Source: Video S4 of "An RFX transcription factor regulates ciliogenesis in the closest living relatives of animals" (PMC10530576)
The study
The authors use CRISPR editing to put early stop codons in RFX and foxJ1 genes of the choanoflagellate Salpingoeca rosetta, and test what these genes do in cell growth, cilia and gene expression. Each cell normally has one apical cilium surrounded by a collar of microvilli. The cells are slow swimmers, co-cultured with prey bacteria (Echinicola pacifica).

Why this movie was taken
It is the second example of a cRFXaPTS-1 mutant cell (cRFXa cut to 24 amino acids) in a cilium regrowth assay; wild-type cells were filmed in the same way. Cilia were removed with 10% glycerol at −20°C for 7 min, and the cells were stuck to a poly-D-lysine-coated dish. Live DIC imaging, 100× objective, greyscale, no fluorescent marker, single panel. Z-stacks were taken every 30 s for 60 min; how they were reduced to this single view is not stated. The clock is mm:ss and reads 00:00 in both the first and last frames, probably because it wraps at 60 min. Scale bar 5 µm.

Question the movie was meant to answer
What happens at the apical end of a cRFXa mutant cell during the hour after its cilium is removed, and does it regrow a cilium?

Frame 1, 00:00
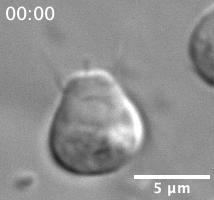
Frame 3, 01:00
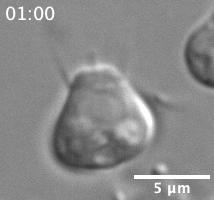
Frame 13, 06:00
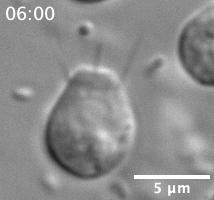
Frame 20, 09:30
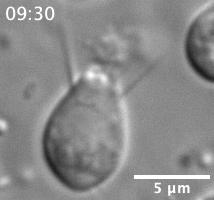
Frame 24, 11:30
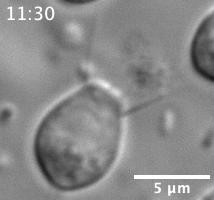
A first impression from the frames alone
Cilium losses recur about every 12-13 minutes, as if outgrowth and collapse form a slow cycle. Seen: the shaft or apical body stops standing at about 08:30-09:00, 20:00-21:00, 32:00-32:30, 44:30-45:00 and 58:30-59:00. The gaps between losses are therefore roughly 12, 12, 12.5 and 13.5 min. Growth phases before the first, third and fifth losses each last about 8-9 min. Known: cilium regrowth is normally described as one decelerating rise to a steady length, not a relaxation cycle. Inference: assembly and failure may be coupled, for example by a slow cortical or membrane-traffic rhythm, or by a fixed lifetime of an unstable axoneme. Caveats: there are only four intervals, the 20:00 event is ambiguous, and a slow rocking of the cell could hide the shaft at similar intervals.

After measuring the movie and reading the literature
Mutant cilia collapse repeatedly, without a proven clock
One choanoflagellate cell lacking cRFXa regrew and lost its cilium five or probably six times in an hour; the losses look evenly spaced only if a probable early one is left out, and a second mutant cell collapsed at uneven intervals.

This movie shows one choanoflagellate cell, truncated for the transcription factor cRFXa, trying to rebuild its single cilium after it was stripped off. The first reader saw five losses at gaps of 12 to 14 minutes and suggested a slow cycle. The test that matters came out against a cycle: in the one other mutant movie, the gaps are uneven.

All five losses are seen. The shaft does not merely fade: it leans, thickens, folds or rounds into a ball, disappears, and a nub then rises again. The doubtful event at 20:00 is a collapse too: nub at frames 36-39, ball at 41-42, gone by 44. Tilting of one permanent shaft does not easily give that sequence, but I could not measure tilt and the z-stacks are not available.

The regularity is fragile. At frames 27-28 another dark ball sits on the apical membrane and is soon gone; it is as strong as the 20:00 ball. Bacteria drift nearby, so it is probable, not certain. With it, the gaps are 4.5, 7, 12, 12.25 and 13.75 minutes and their variation rises from 8% to 40%. Without it, the four gaps stay even, but if each round includes an assumed 9 minutes of regrowth, chance gives such evenness about 5% of the time.

The other mutant cell collapses at least seven times, with clear gaps of 4, 8, 6, 3, 4.5 and 12 minutes, mostly as small balls and once as a 4.3 um shaft; its next cilium survives. Wild type is not free of collapse: one of two cells shows an early nub-ball-gone sequence and an apparent later loss; the other cannot be scored after frame 39.

The simplest account is repeated failure of a young cilium, each gap depending on how long that attempt lasts. That is inferred; no marker shows whether axoneme, membrane or transport fails. The paper already reports the collapses: 6.24 per mutant cell per hour against 1.00, a drawn loop of growth, collapse and regrowth, and resorption in about a minute. Its single-cell counts, 0 to about 20, do not suggest a shared 12-minute period. Figure S2 gives regeneration curves only. I found no interval analysis there or in searches.

One small hint remains: four rounds with long shafts, three here and one in the other mutant, lasted 12-14 minutes. One further shaft did not fail. The finding is mostly a described phenotype with an over-read rhythm.

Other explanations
1. A slow 12-13 min cortical or trafficking clock, about 5%. For: reader's four gaps have CV 0.08; memoryless waiting gives this with P about 0.0003, rising to 0.05 with a 9 min obligatory regrowth (the 9 min is assumed). Against: S3, the probable frame-27 event, the brief second round. Test needed, not possible here: intervals in many cells.
2. A typical lifetime or length for shafts past the nub stage, about 8%. For: three late S4 rounds and one S3 round last 12-14 min. Against: n = 4 in two cells; failure at 2.2 to 4.3 um; S3's last shaft passed it.
3. One permanent shaft tilting out of view, about 2%. For: collar lines defocus near 67-71 and 92-97. Against: thickening, folding, balls, and regrowth from a nub. Not tested: my pose measure was too noisy (shift-test P 0.09 in S4, 0.92 in S3), and z-stacks are not available.
4. Balls are bacteria: open for frames 27-28 (this would restore the reader's even gaps in this one cell); unlikely for 41-42, which grows from a nub.

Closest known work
PMC10530576 (source; opened in passages) is the nearest: same cells, same repeated collapse and regrowth, with counts. Left as new: only the gap lengths in two example cells, which do not show a period. PMC7895527 (opened in passages): S. rosetta retracts its flagellum within minutes under confinement and regrows it after release; induced, not repeated failure in a mutant. PMC6699714 (opened in passages): mammalian primary cilium loss is gradual, instant or combined; no repeated failure of regrowth in the passages read. Searches 20-23, 26, 27, 32, 33 returned no title or opening reporting a fixed period of nascent cilium collapse.

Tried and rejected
- Fixed period: fails in S3, and in S4 if frame 27 counts.
- Fixed failure length: about 1 um or less to 4.3 um.
- Pose change around collapses: too noisy, not used.
- My first view that wild type S2 grows without loss: wrong. Closer viewing shows an early nub-ball-gone sequence and an apparent later loss.
- Blob test for frame 27: supports a collapse-like body, cannot exclude a bacterium.
- Growth speed against wild type: wild type not measured, no claim.
- Repeated frames: none below threshold.

